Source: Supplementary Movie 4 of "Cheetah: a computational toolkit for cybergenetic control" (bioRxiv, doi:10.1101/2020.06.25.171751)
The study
The authors present software that segments microscope images with a U-Net neural network, measures cells and can drive feedback control. They use it on Escherichia coli and mouse embryonic stem cells in microfluidic chips.

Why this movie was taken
It is an example of the software's built-in single-cell analysis. E. coli carrying a GFP gene regulated by an orthogonal sigma/anti-sigma pair are in a microfluidic trapping chamber (37°C, LB medium, 100X objective). It is probably the paper's open-loop bacterial experiment, imaged every 5 min over 24 h; the plot axis runs from 0 to just under 1400 min. Top left: phase contrast. Below it: GFP fluorescence in false colour. Top right: segmented cells labelled by colour, each with a light grey bounding box, a red circle (centre of mass) and a red line (major axis, i.e. orientation). Bottom: plots against time (min) of cell count (blue) and single-cell GFP in arbitrary units (green line, average; shading, ± standard deviation). No scale bar.

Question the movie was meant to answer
What can automated segmentation report about the number, position, orientation and GFP fluorescence of individual bacteria in the chamber over time?

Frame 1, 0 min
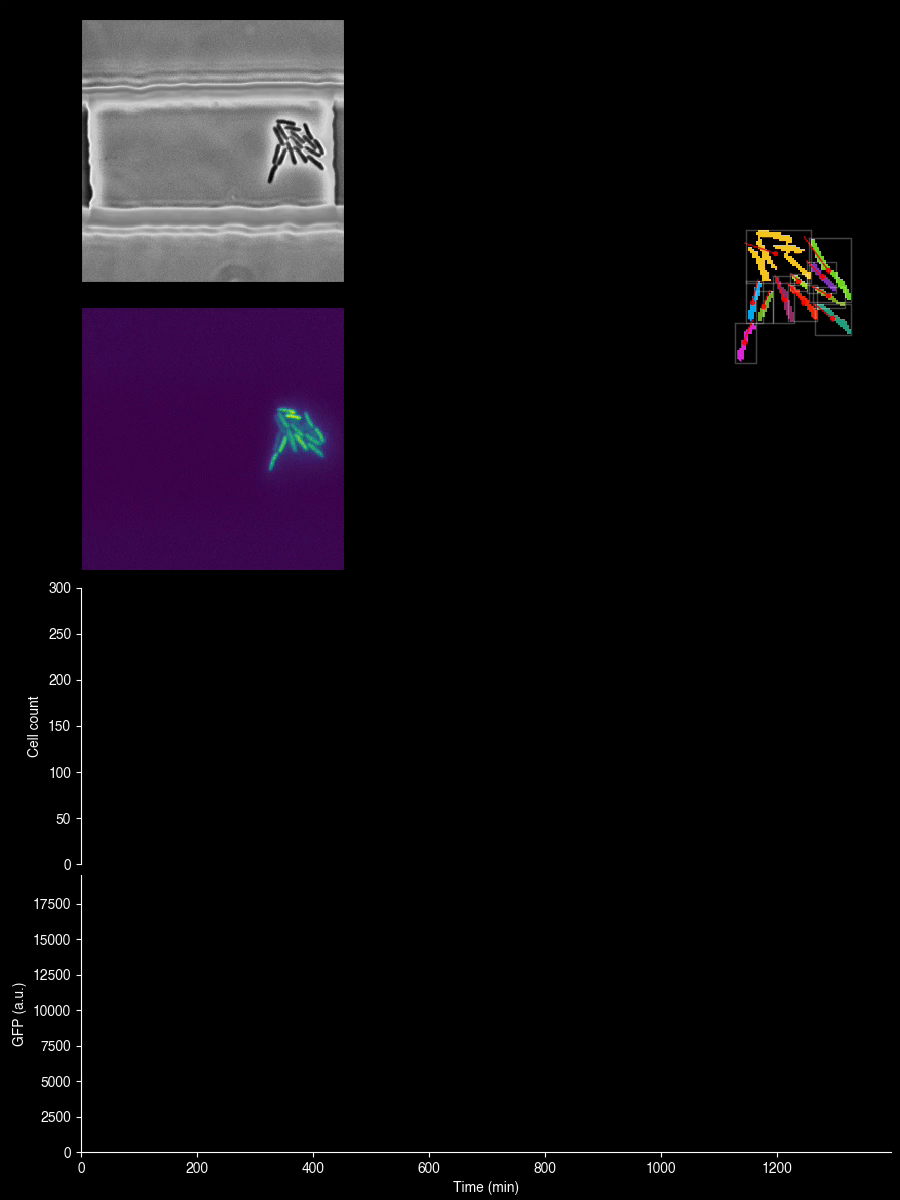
These E. coli carry a GFP gene whose transcription depends on an orthogonal sigma factor, a subunit that steers the cell's own RNA polymerase to a promoter the native sigma factors largely ignore. The matching anti-sigma binds that sigma and keeps it from the polymerase, so GFP output reflects how much sigma is left free. Since GFP is usually stable in E. coli, each cell's level is set by synthesis against dilution as it grows and divides. Shallow traps of this kind typically hold cells in one layer while LB is supplied from adjoining channels and surplus cells are pushed out. The experiment follows how cell number, packing, orientation and GFP develop as one founding population grows.

At the start, roughly fifteen to twenty rods sit in a loose cluster near one end of an otherwise empty chamber, so space is not yet limiting. They lie in small, roughly parallel groups at differing angles, probably because sisters stay side by side after division. The GFP gene is already expressed in essentially all of them, and a few cells near the cluster's edge are clearly brighter, so expression differs between neighbours. The segmentation fuses several touching cells into one object, so the first count will probably be too low.

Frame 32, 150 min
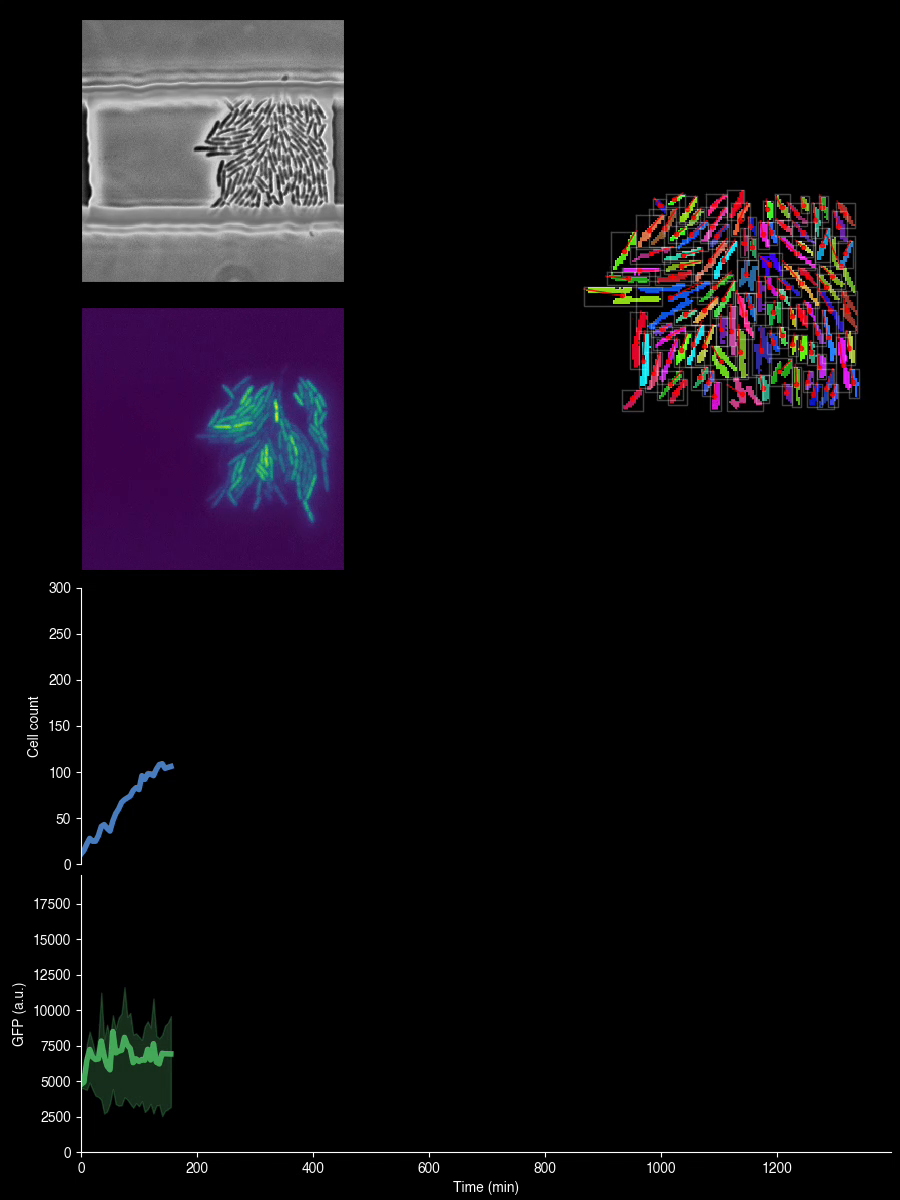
The population has moved from growing freely to growing against its boundaries. Division took the count from under 20 to about 70 by 78 min, with numbers and occupied area doubling every 37-40 min. By then the colony spanned the chamber's width, and expansion slowed to a doubling time of roughly 2 h, reaching 105-110 cells. Since the cells remain ordinary-looking rods, the likeliest cause is loss through the long sides rather than failing growth. GFP-positive rods already project past both sides at 78 min, so these probably open onto the channels. No expulsion is clearly caught, and merged cells still bias the count.

Growth pressure also orders the rods. Those in the colony's interior now mostly point toward the long sides, while those at the front fan out into the empty space.

Plotted mean GFP stays near 7,000 after an early rise, which would mean synthesis roughly balances dilution. A companion analysis of this run (Supplementary Movie 1) instead falls from about 4,000 to near 3,000, so the early balance is uncertain. Cells differ widely: dense patches visible in phase contrast show almost no GFP. Their contiguity suggests inherited low expression, perhaps from sigma/anti-sigma imbalance or plasmid loss if the circuit is plasmid-borne.

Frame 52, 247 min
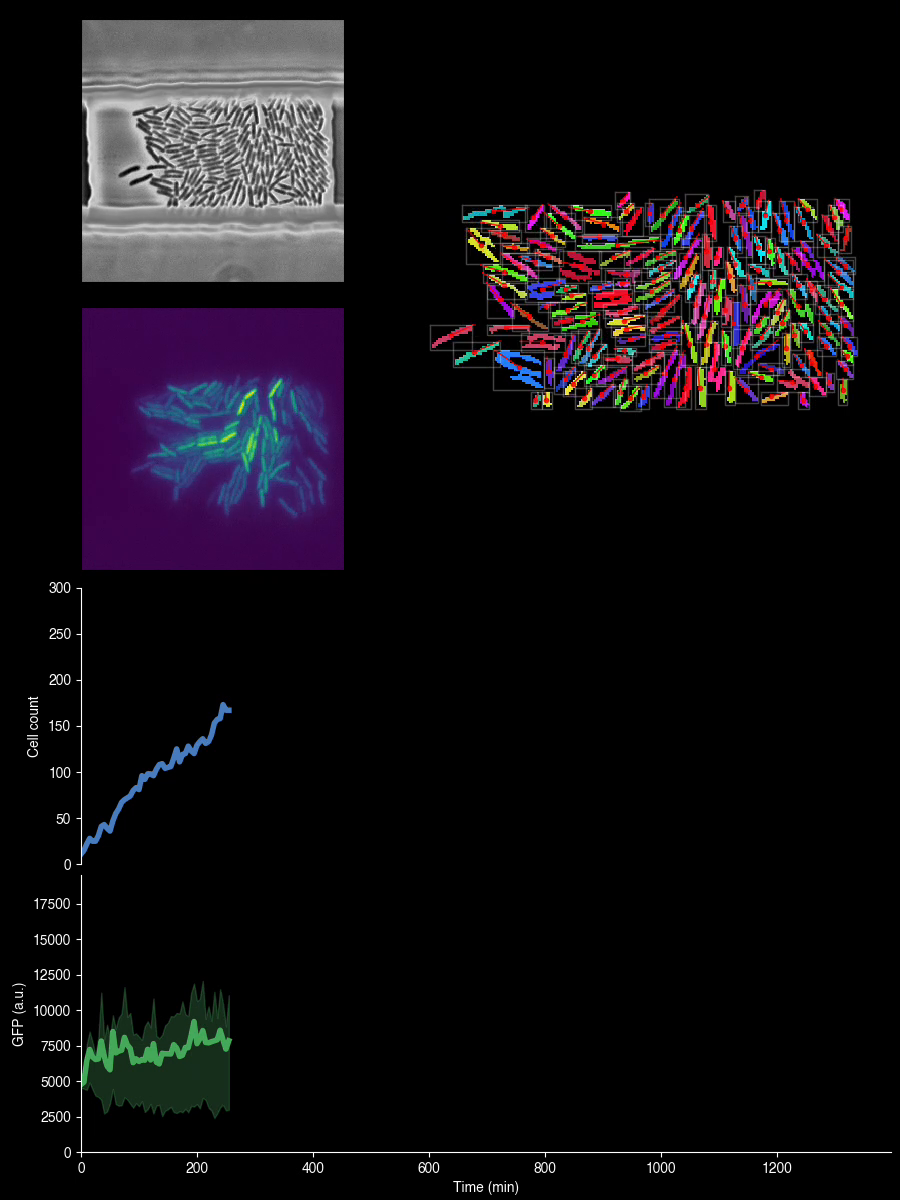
The colony is advancing into the remaining free space, now filling roughly four-fifths of the chamber. The count rises from about 106 to 167, close to the 1.5-fold growth in occupied area, so packing is nearly constant and growth pressure mainly drives the front forward. The gain is only about 1.6-fold in 97 min, much slower than the initial doubling every 40 min or so. Loss through the long sides is the likeliest reason and is now visible: from about 218 min one GFP-positive cell hangs over a long side, extends farther into the adjoining channel until 237, and is gone at 242. Slower growth could also contribute.

The advancing half now has many rods aligned along the chamber, probably by flow toward the free space, while cells nearer the end where the founders sat still point toward the long sides.

Mean GFP stays around 7,500-8,000, within its fluctuations, with the wide spread persisting. Bright cells form streaks from the middle toward the front, as expected if related cells are carried along together, while near-dark cells persist, including the protruding ones, so low expressers still grow.

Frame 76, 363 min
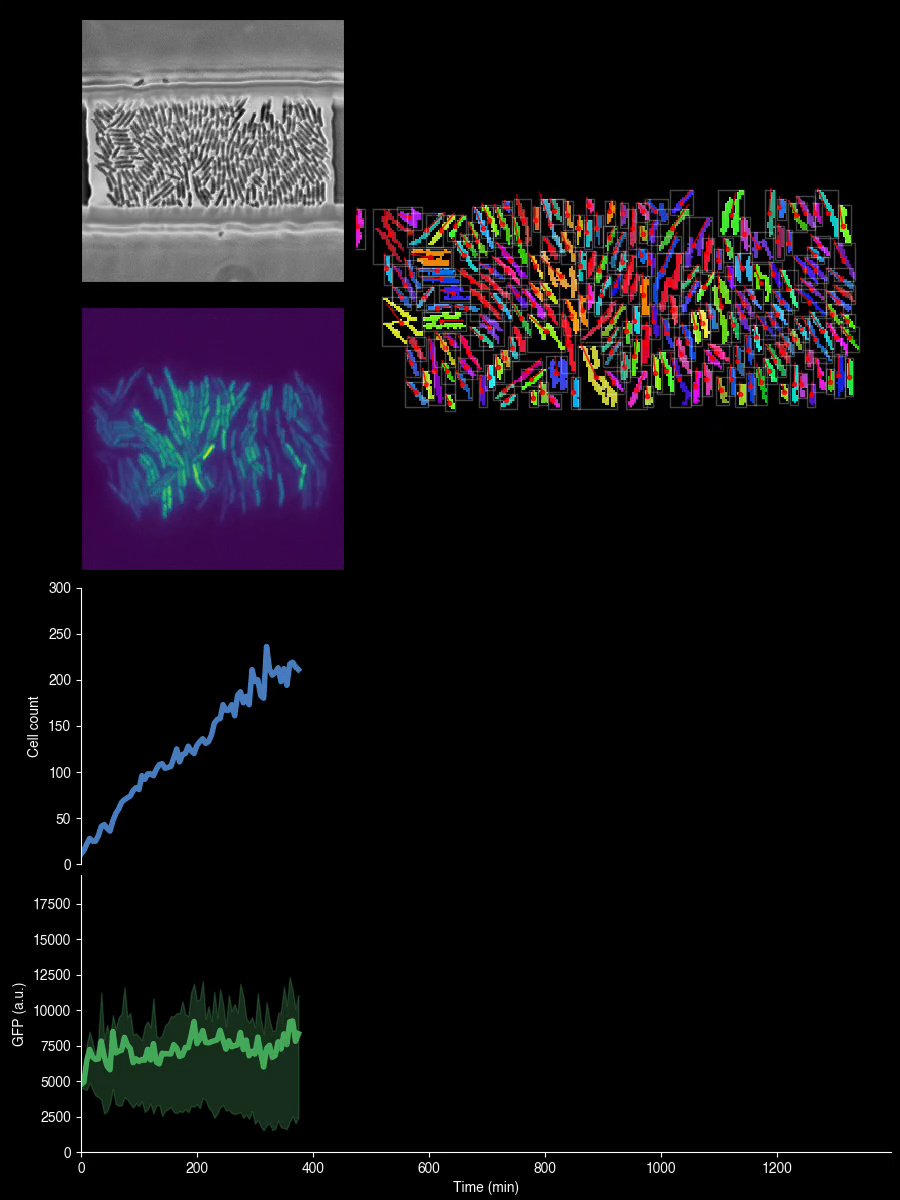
The population has nearly filled the chamber, so it is shifting from colonising space to turnover, with new cells balanced by cells lost. The front advanced almost to the far end wall, and the count rose from about 167 to 210, again roughly in step with occupied area. Since about 325 min it has hovered near 195-220. The isolated peak near 235 follows the abrupt loosening seen at 305 min, so it probably reflects separated rods that are easier to outline.

Loss through the long sides is now better supported: rod-like bodies appear in both adjoining channels, and gaps open from these sides. At 300-310 min a slanting void cut across the colony from both sides and closed by about 320; another now opens along one side. Groups had probably slipped out, after which growth pressure pushed neighbours into the space.

With little room ahead, most rods in the former advancing half have turned toward the long sides, as expected if growth-driven flow now exits there. A small group by the far wall still lies lengthwise.

Mean GFP fluctuates between about 6,000 and 9,000 without a clear trend. Near-dark cells persist among bright ones, so crowding has not evened out expression.

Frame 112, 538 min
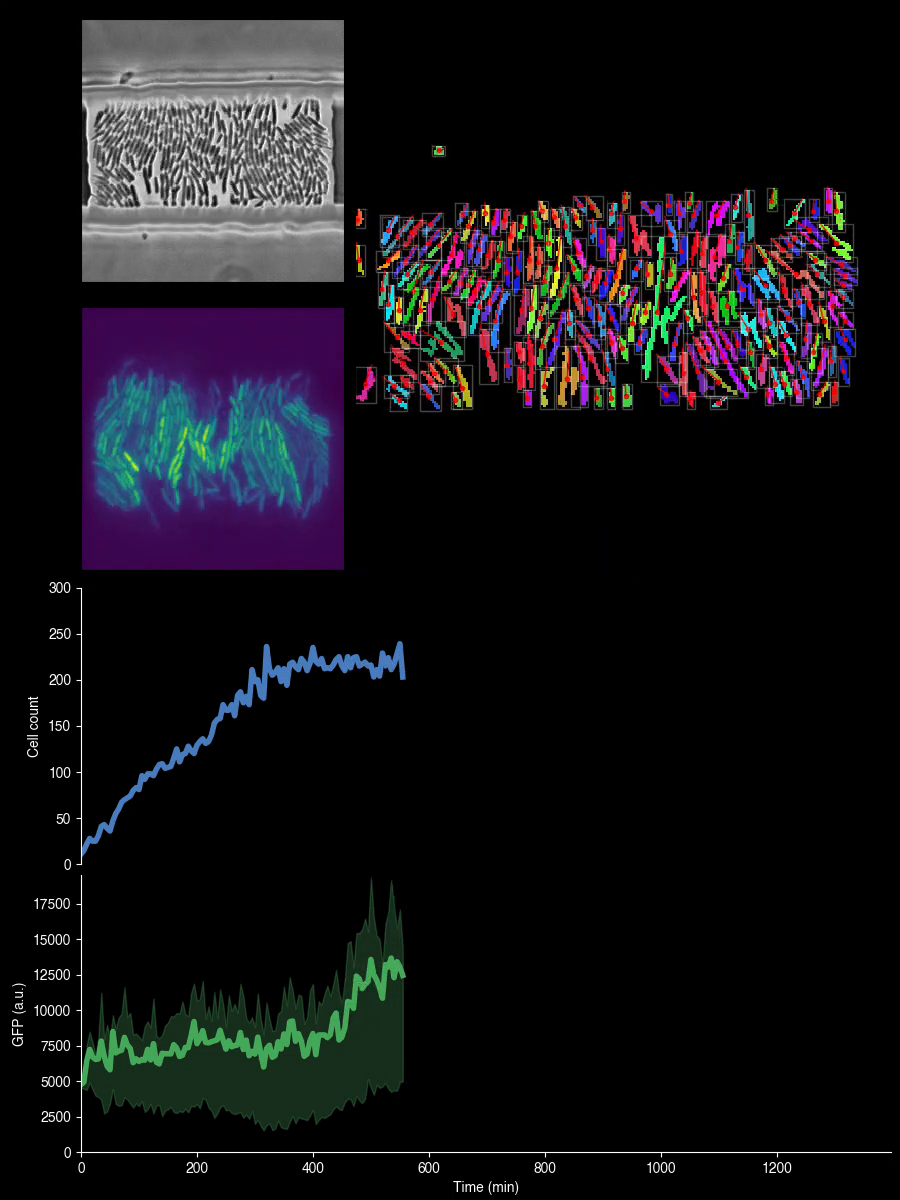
The chamber is now full and turning over at roughly steady size, while the GFP carried per cell climbs. The count holds near 200-240. Gaps keep opening along either long side and the one seen at 363 min had refilled by 392, so growth still offsets loss. Long bodies reach into one adjoining channel from 480 min. At 509-528 min a GFP streak runs from the packed rods at the long side into such a body, so at least one is an elongated cell still held at the chamber's edge; by 538 it has gone. The last lengthwise rods at the far wall have turned obliquely toward the long sides.

Mean GFP was nearly flat until about 430 min on the plot's clock, which runs some 3% ahead of the frame times, then rose to roughly 12,500-13,500 by 500-540. The lower edge of the spread also rose, from about 2,000 to nearly 5,000, and dark patches are now less prominent, so this is more than a few bright outliers. Washout of low-expressing lineages could contribute, as could more free sigma or slower dilution in crowded cells. Refilling rules out a complete growth arrest, not a modest slowdown. The fluorescence picture is rescaled in each frame, so the plot is the safer guide.

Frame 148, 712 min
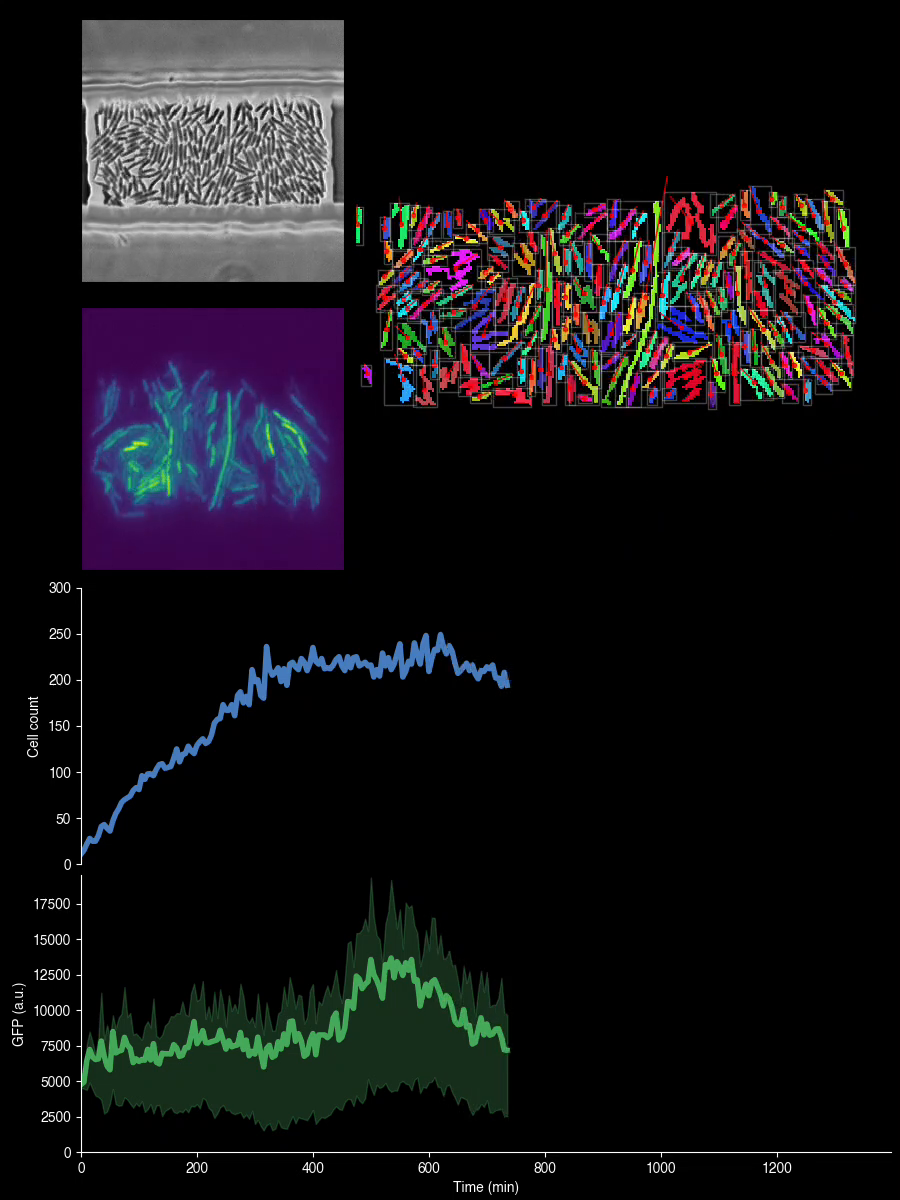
The rise in GFP has reversed although the chamber stays full. On the plot's clock, the mean peaks near 13,500 at about 540-570 min, then falls to roughly 7,500 by 735, close to its earlier level. Both edges of the spread fall too, and near-dark patches stand out again between bright streaks, so permanent loss of low-expressing lineages can't explain the rise. Halving takes about 160 min, far slower than dilution at the 40-min doubling seen early on, so synthesis probably continues at a lower rate, unless crowded cells grow much more slowly. Less free sigma or a return of low expressers could explain this; phase-contrast detail stays steady, which argues against gross focus drift.

Gaps along one long side at 625 and 654 min refill by 683, so growth continues. A very long, GFP-positive cell, recognisable since about 570 min, now spans the chamber, and GFP-positive filaments hang from one long side into the channel at 576-683, so some cells elongate without dividing. A flat, triangular GFP-positive body by that side at 596-625 min points to abnormal shape too.

Rods in the far, last-filled end have lost much of their alignment and curve into a swirl, while those at the founding end stay ordered. The count drops from about 250 to 195 without emptying, so longer cells and merged outlines probably contribute.

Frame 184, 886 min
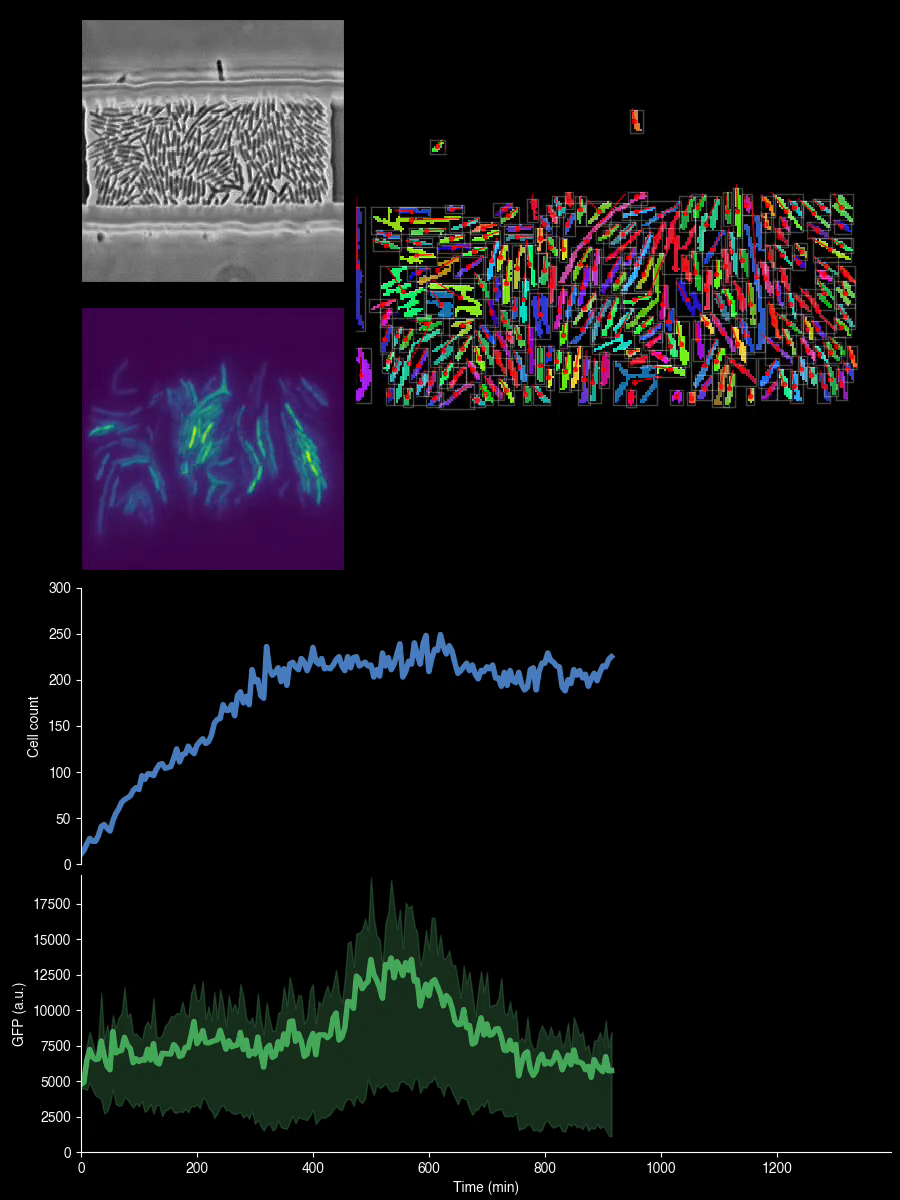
The population has settled into a lower GFP state while the full chamber keeps replacing its cells. Mean GFP stops falling at about 760-780 min on the plot's clock, then fluctuates around 6,000-6,500, slightly below its early level. Synthesis and dilution are therefore roughly balanced again, and the rise was a transient. Its cause remains open. The spread's lower edge sinks to about 1,000-2,000, and wide near-dark areas separate bright streaks, so low expressers persist and may have gained ground.

The count stays between about 190 and 230. Gaps at 741, 799 and 828 min close again, so growth still replaces losses. The chamber-spanning cell stays GFP-positive until about 838 min, then is lost by 848, with shorter bright pieces in its place; whether it divided, broke or slipped out isn't clear. Another long cell, hanging from the opposite long side, lengthens into the channel until about 848 min, with GFP tracing it back to the colony. Bodies in the channels, and fragments of the far end wall, are also segmented, slightly inflating the count.

Near the far, last-filled end, the swirl has given way to lengthwise and oblique rods that bend into the steeper rods of the middle. Gaps nearby probably relieved pressure, letting growth push these cells inward from the wall.

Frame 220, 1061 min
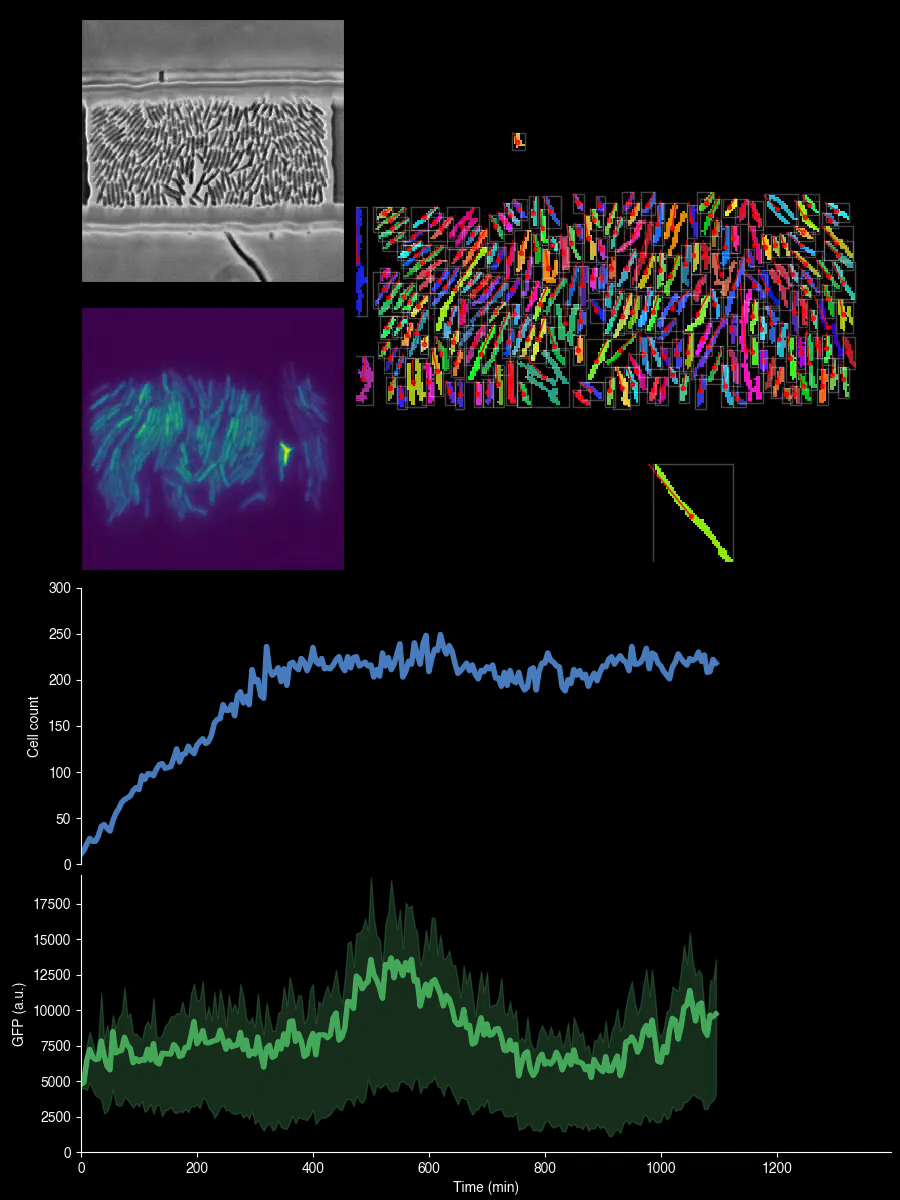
The population is climbing out of its low GFP state a second time, so its expression level wanders reversibly rather than settling. Mean GFP turns upward near 935 min on the plot's clock, falters near 1000, peaks around 11,000 near 1050 and is now about 9,800. The spread's lower edge rises from roughly 1,000-2,000 to 4,000, and moderate GFP now fills most of the chamber. A dim band remains near the founding end, about a tenth of the chamber's length. More free sigma across many cells, or replacement of dim lineages by brighter ones, could explain the rise; a change in fluorescence focus remains possible.

Turnover stays brisk: a large gap along one long side at 974 min closes by 1003, and one opposite closes by 1032, while the count holds near 205-235. Such refilling argues against growth arrest as the cause of the rise. Lengthwise rods near the far end have turned obliquely toward the long sides.

Some cells still fail to divide normally. The long GFP-positive body in one channel at 915 min is probably a filamentous cell, and at 954-1003 another extends from inside the chamber into the channel with unbroken GFP. In the dim band a cell swells from 1027 min into a very bright triangle, suggesting disturbed wall growth or division.

